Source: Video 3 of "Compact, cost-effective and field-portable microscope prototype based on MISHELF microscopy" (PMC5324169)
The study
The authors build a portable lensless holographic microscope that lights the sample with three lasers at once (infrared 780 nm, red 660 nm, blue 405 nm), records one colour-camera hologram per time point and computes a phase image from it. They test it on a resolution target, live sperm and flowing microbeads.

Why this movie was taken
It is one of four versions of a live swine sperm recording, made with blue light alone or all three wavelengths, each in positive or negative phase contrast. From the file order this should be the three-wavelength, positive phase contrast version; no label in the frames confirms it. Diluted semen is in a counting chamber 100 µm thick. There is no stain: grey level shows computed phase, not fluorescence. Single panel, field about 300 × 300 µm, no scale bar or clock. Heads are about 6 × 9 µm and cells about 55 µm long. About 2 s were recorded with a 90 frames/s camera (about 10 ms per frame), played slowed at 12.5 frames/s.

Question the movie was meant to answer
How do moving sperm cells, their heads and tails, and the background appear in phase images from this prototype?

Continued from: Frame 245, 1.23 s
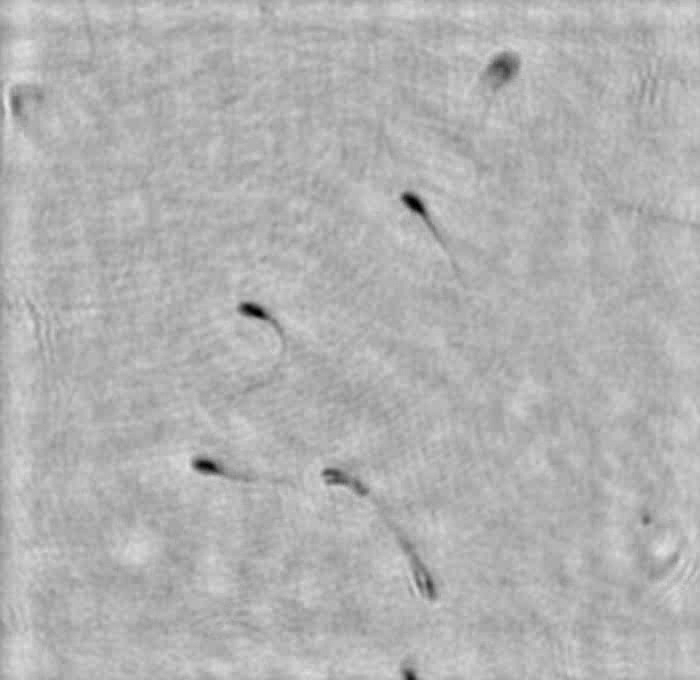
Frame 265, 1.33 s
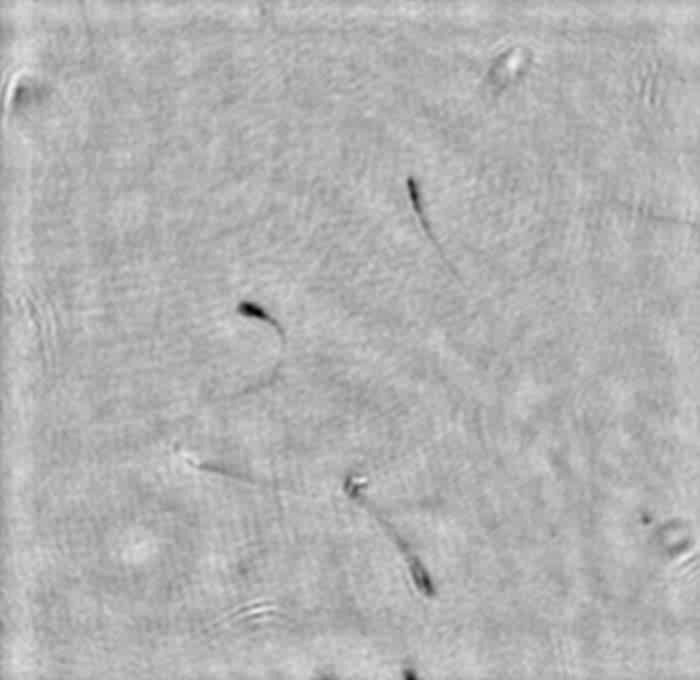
The two focused swimmers keep rolling and advancing, still nearly in step. The right-hand head is broad until about 1.28 s, then narrows steadily to a thin, dark blade at 1.32-1.34 s, about 0.13 s after its last thin view. The lower head stays dark through 1.29 s, then turns bright and hollow at 1.31-1.33 s, 0.12 s after its last fade. The heads differ in appearance, one a dark blade and the other a bright outline, but both are thinnest within about 0.02 s of each other. That difference favours separate phase wraps in each cell over one shared reconstruction shift. The right-hand cell gains about 4 µm and the lower one about 9 µm, with the lower head tilting steeply at 1.24 and 1.29 s as its tail curves, probably in recoil.

The tethered neighbour's upper end is compact and dark at 1.24-1.26 s, thins in line with its tail by 1.28 s, and by 1.32-1.33 s has curled to the opposite side as a short, pale hook. It therefore bends across its own axis instead of merely flickering.

A second dark head appears intermittently at the lower edge, perhaps swinging across the border. The C-bent sperm remains still.

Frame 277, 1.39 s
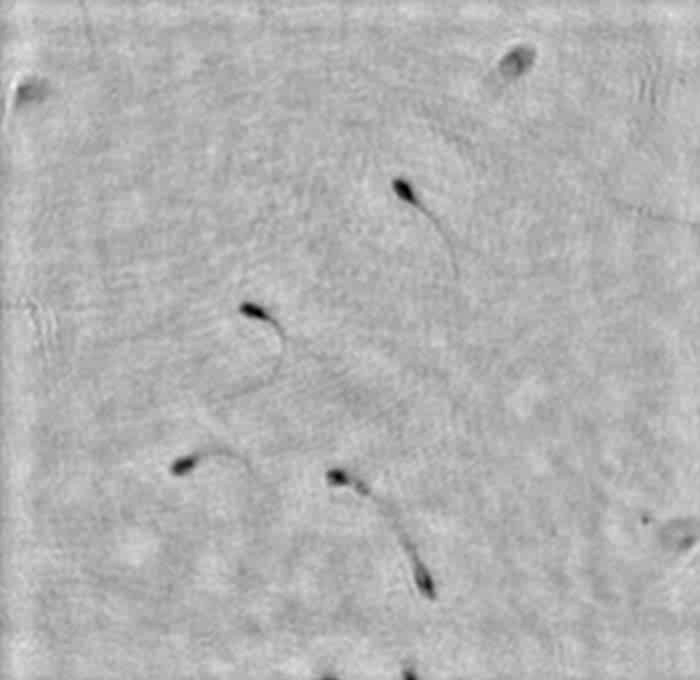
The lower sperm's flagellum beats in a rhythm that is unusually clear here. Its head, bright at 1.33 s, is dark again by 1.34 s. The cell then repeats its posture every three frames: straight-tailed and tilted at 1.34 and 1.37 s, flatter at 1.35 and 1.38 s. By 1.39 s the tail arches strongly and the head tips the opposite way. This fits roughly 30 beats per second, though aliasing remains possible. Between matching postures the head gains only 2-3 µm, near 70 µm/s, so much of each stroke rocks the cell.

The right-hand head opens gradually from a pale blade at 1.34 s to face-on by 1.39 s, then swings about 20° as its tail curves. The lower head recovers more abruptly, as a phase wrap would make it.

The tethered neighbour's upper end stays hooked until 1.35 s, straightens at 1.36 s and is compact and dark from 1.37 s. Its far end, hollow until now, turns solid, dark and pear-shaped between 1.33 and 1.36 s, like a head with a midpiece leading away from it. This may be two sperm with overlapping tails, or one anchored by the far head whose flagellum tip does the bending. The C-bent sperm stays still.

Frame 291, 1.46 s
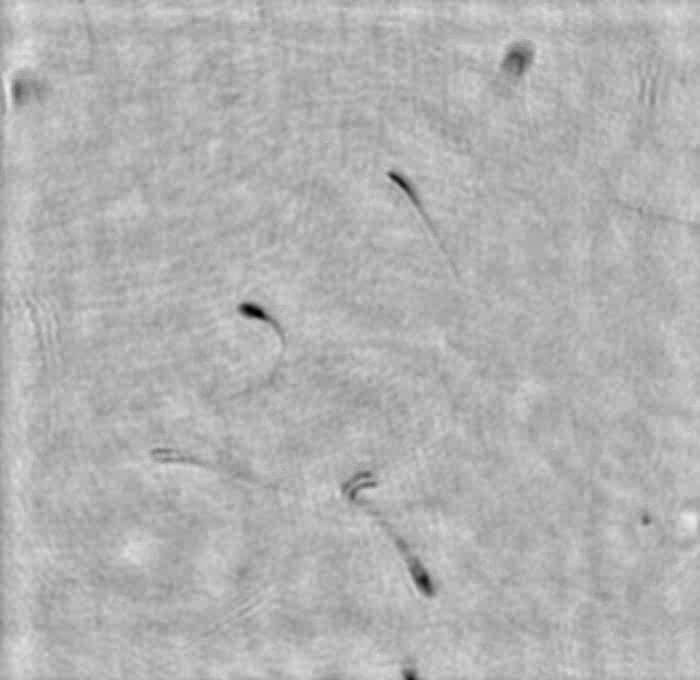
The tethered neighbour below centre makes its largest movement so far, repeating more widely the hook it formed at 1.32-1.35 s. Its dark upper end points away from its far end until 1.40 s, turns narrow and patchy at 1.41 s, stands across its old line at 1.42-1.43 s, and is a pale, striped hook curling to the opposite side by 1.45 s. That is roughly 90-120° in about 0.05 s, while the far head stays put. The lower swimmer's head is now 70-80 µm away, so a nudge from it is unlikely. The recurrence about 0.12 s later fits an active, restrained bend, whether the moving part is a second head and neck or the flagellum of the far cell; phase wrapping may exaggerate the hook.

The lower swimmer's tail arches at 1.39 and again at 1.42 s, repeating the three-frame beat; its head then turns hollow at 1.45-1.46 s. The right-hand head narrows from 1.43 s to a dark blade, about 0.13 s after its last one, keeping its roll near 4 turns per second. Their heads shift about 7 µm (partly sideways) and 3 µm. The C-bent sperm remains still.

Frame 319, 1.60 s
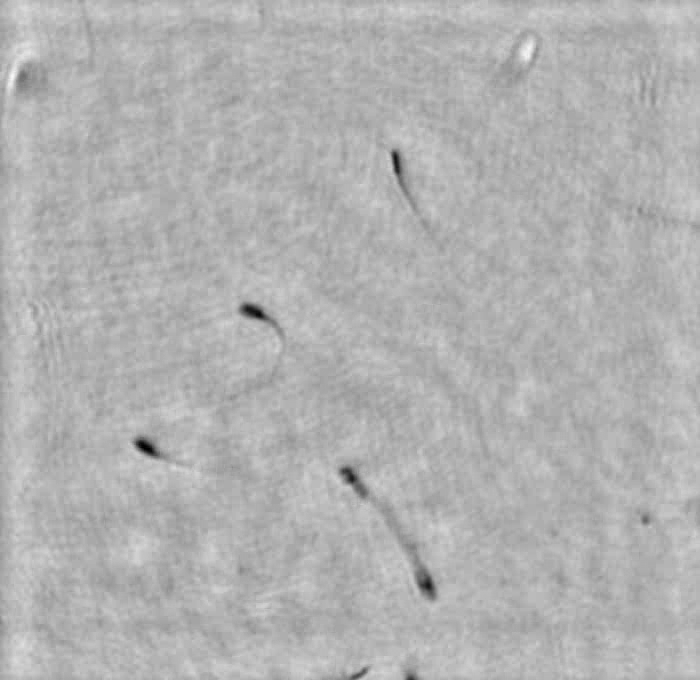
The two focused swimmers each complete another roll step, still nearly together. The right-hand head opens from a blade at 1.46 s to face-on at 1.50-1.53 s and is edge-on again at 1.57-1.60 s, about 0.12 s later, still near 4 turns per second. The lower head is dark at 1.48-1.53 s, pale at 1.55-1.59 s, almost vanishing at 1.57 s while its tail remains visible, and solid by 1.60 s. The right-hand cell advances about 6 µm and the lower one about 8-9 µm (roughly 45 and 60 µm/s). The right-hand head also ends about 30° off its earlier axis above a curved tail, probably recoil rather than a lasting turn.

The tethered neighbour's hook persists through 1.48 s, then straightens within about 0.02 s. Its upper end lies in line with the fixed far end at 1.50-1.53 s, stands upright at 1.54-1.56 s and is back in line at 1.58-1.60 s. Repeated bending and return, about every 0.08 s here, suits a live, restrained sperm better than a phase jump.

A head at the lower border shows at 1.50-1.57 s and leaves a thin curved sliver by 1.60 s. It now lies nearer the stationary head than when it first showed, so it is probably a sperm swimming along the border and turning edge-on. The C-bent sperm remains still.

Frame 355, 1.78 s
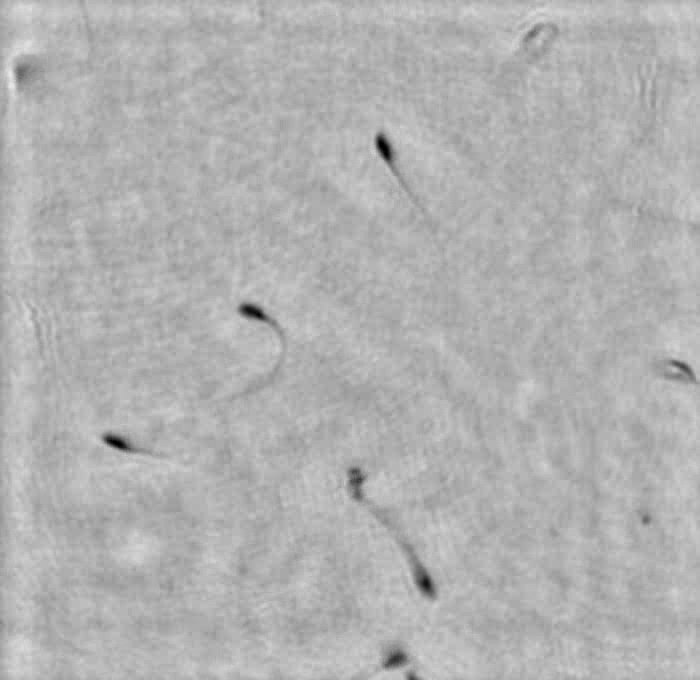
Two more swimmers enter this layer's view while the focused pair keep rolling. A head comes in at the right edge at about 1.65 s, turns from dark to bright by 1.74-1.75 s, and moves several micrometres inward; its brightening falls between the focused pair's fades. At the lower border, the head seen earlier shifts about 15 µm sideways and comes into view with a faint tail behind it, swimming along the border toward the stationary head there.

The right-hand head opens by 1.63 s, fades to a sliver at 1.69-1.71 s and is broad by 1.75 s, while the lower head pales at 1.68 and 1.70 s with a darker frame between. Both steps come about 0.12 s after the last, with gains of about 11 and 12 µm (60 and 70 µm/s).

The tethered neighbour's upper end alternates between in line (1.60, 1.66, 1.75 s) and sharply angled (1.63, 1.69-1.72, 1.78-1.80 s) above its fixed far end, a cycle of about 0.08-0.09 s, or 11-12 per second. Such regular recurrence favours an active, restrained beat over a single phase jump; it is slower than the free swimmers' roughly 30 per second. The C-bent sperm remains still.

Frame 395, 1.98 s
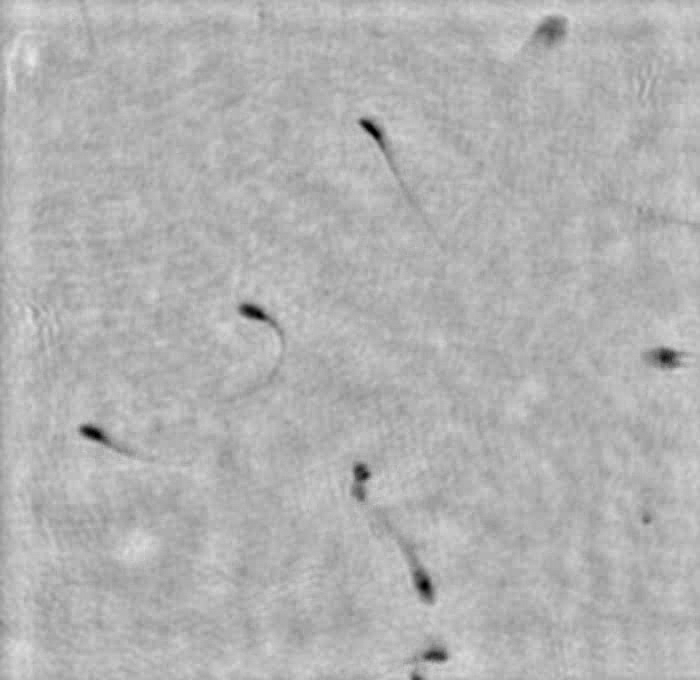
The sperm near the lower border swims past the stationary head beside it without stopping. Its head crosses from one side to the other, about 17 µm in 0.2 s (roughly 85 µm/s), thinning to a streak at 1.94 s, probably as it turns edge-on. As in the earlier pass, close approach in projection does not lead to sticking, though their depths are unknown.

The tethered neighbour's upper end swings through a wide arc above its fixed far end: upright at 1.78-1.81 s, in line at 1.84 s, hooked to the opposite side at 1.88-1.92 s and upright again by 1.94 s. The return through an intermediate posture favours a real, restrained bending movement over a two-state phase jump.

The focused pair keep rolling. The lower head fades at 1.81 and 1.94 s, 0.13 s apart, while the right-hand head is thin at 1.81-1.85 s, broad by 1.88 s and thin again for most of 1.93-1.97 s. They gain about 11 and 8 µm (roughly 55 and 40 µm/s). The right-edge swimmer moves further inward and its head turns bright at 1.87-1.89 s, when the pair are broad and dark, so it rolls out of step with them. The C-bent sperm remains still.

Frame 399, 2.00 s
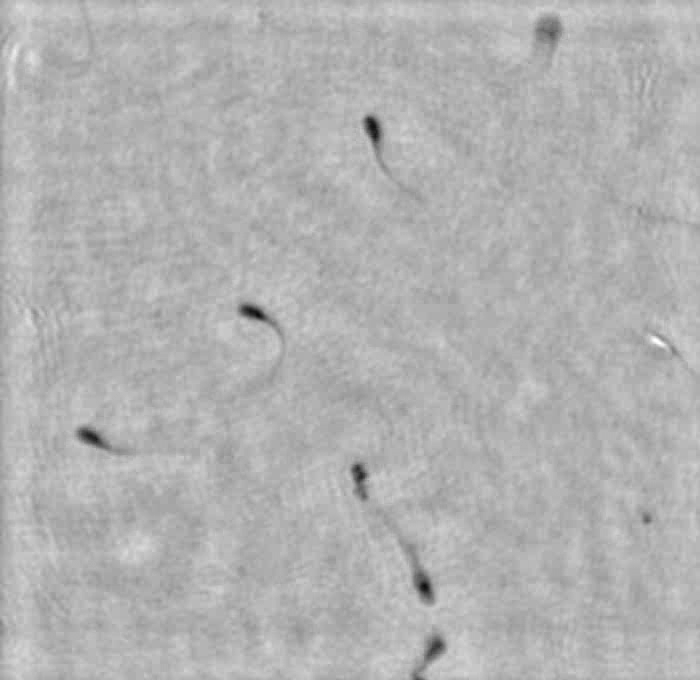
[2.00 s] In about 0.02 s the flagella mainly swing the heads sideways. The right-hand sperm's tail, straight at 1.98 s, arches one way at 1.99 s and the other way by 2.00 s, while its broadening head turns about 30° with almost no advance. The lower swimmer's head tilts, flattens and tilts again, gaining only 1-2 µm. Both suit recoil from a beat near 30 per second, poorly resolved at this frame rate.

The right-edge swimmer narrows from a broad head to a thin dark blade, then turns bright while still thin, with its tail now visible behind. The narrowing before brightening supports edge-on rolling with a phase wrap.

The lower-border swimmer's head swings about 50-60°, its neck now overlapping the stationary head in projection; recoil is likely, but brief contact is possible. The tethered neighbour shifts only slightly, and the C-bent sperm has shown no beat throughout, so it is probably immotile or stuck.

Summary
Boar sperm swim by bending a flagellum; dynein motors drive it in mammalian sperm generally. Here the beat also swings and probably rolls the head. The right-hand sperm travels about 95 µm from 0 to 2.00 s (about 47 µm/s). The sperm below centre passes its neighbour by 0.51 s, then covers another 100 µm by 2.00 s (about 67 µm/s). The right-hand head turns thin or pale 16 times, every 0.127 s on average, and successive edge-on views alternate between two headings about 25° apart. The full posture therefore repeats every 0.25 s, about 4 turns per second if this is rolling, though rocking between opposite edges is not excluded. Faster head swings suggest 30-35 beats per second, several beats per roll; in mouse sperm rolling is tied to each beat (PMC4354980). If the camera ran at 90 frames/s, these rates are about 10% too high. The C-bent sperm never beats and shifts under 2 µm, like a stationary speck, so bulk drift cannot explain the swimmers' travel. The neighbour below centre swings its upper end about 11 times per second without progressing, most widely from 1.40 s, probably a restrained live cell. Blurred sperm swim at other depths, and new swimmers come into clear view from about 1.65 s.

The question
The movie answers it clearly for focused heads and only partly for tails. Broad heads are compact and dark (0.51, 1.39 s), thin heads can be dark blades, and some turn pale, hollow or bright (2.00 s), probably through phase wrapping. Tails are thin grey curves, clearest near the midpiece (0.98, 1.39 s), but they fade toward the tip, so full waveforms cannot be followed. The background is mottled grey, with stationary lines, fringes and a speck. Out-of-focus heads are pale, broad discs (0.00, 0.98 s). A companion version of the same recording with a coarser, more rippled background, probably blue-only, shows the same cells and the same head fades; here the background is smoother. So the fades do not come from combining wavelengths.

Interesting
1. The two focused swimmers have almost the same fade interval (about 0.126 s) despite different speeds, and their fades stay within about 0.03 s of each other from 0.56 to 1.96 s. Blurred swimmers fade about every 0.11 s or 0.24 s, the right-edge swimmer is out of step and the C-bent head stays dark, so a shared flicker is unlikely. I favour a similar roll rate with chance alignment, moderately confidently. Many cells imaged with unwrapped phase and a fixed-cell control would test this.

2. The restrained profile below centre has a head-like body at both ends. Its far end goes from hollow to dark and pear-shaped at 1.33-1.36 s and stays so, perhaps by tilting. It may be two sperm with overlapping or attached tails, or one anchored by the far head whose abnormal or out-of-plane tail tip swings. Confidence is low to moderate. Refocusing through depth, with DNA and membrane stains, would count the heads and trace the tails.

3. The C-bent sperm holds its curve for 2 s. It could be dead, arrested in a bent state, or carry a tail defect. Immotility is fairly certain here; the cause is not. A viability stain, a longer recording and ATP reactivation after demembranation would separate these.

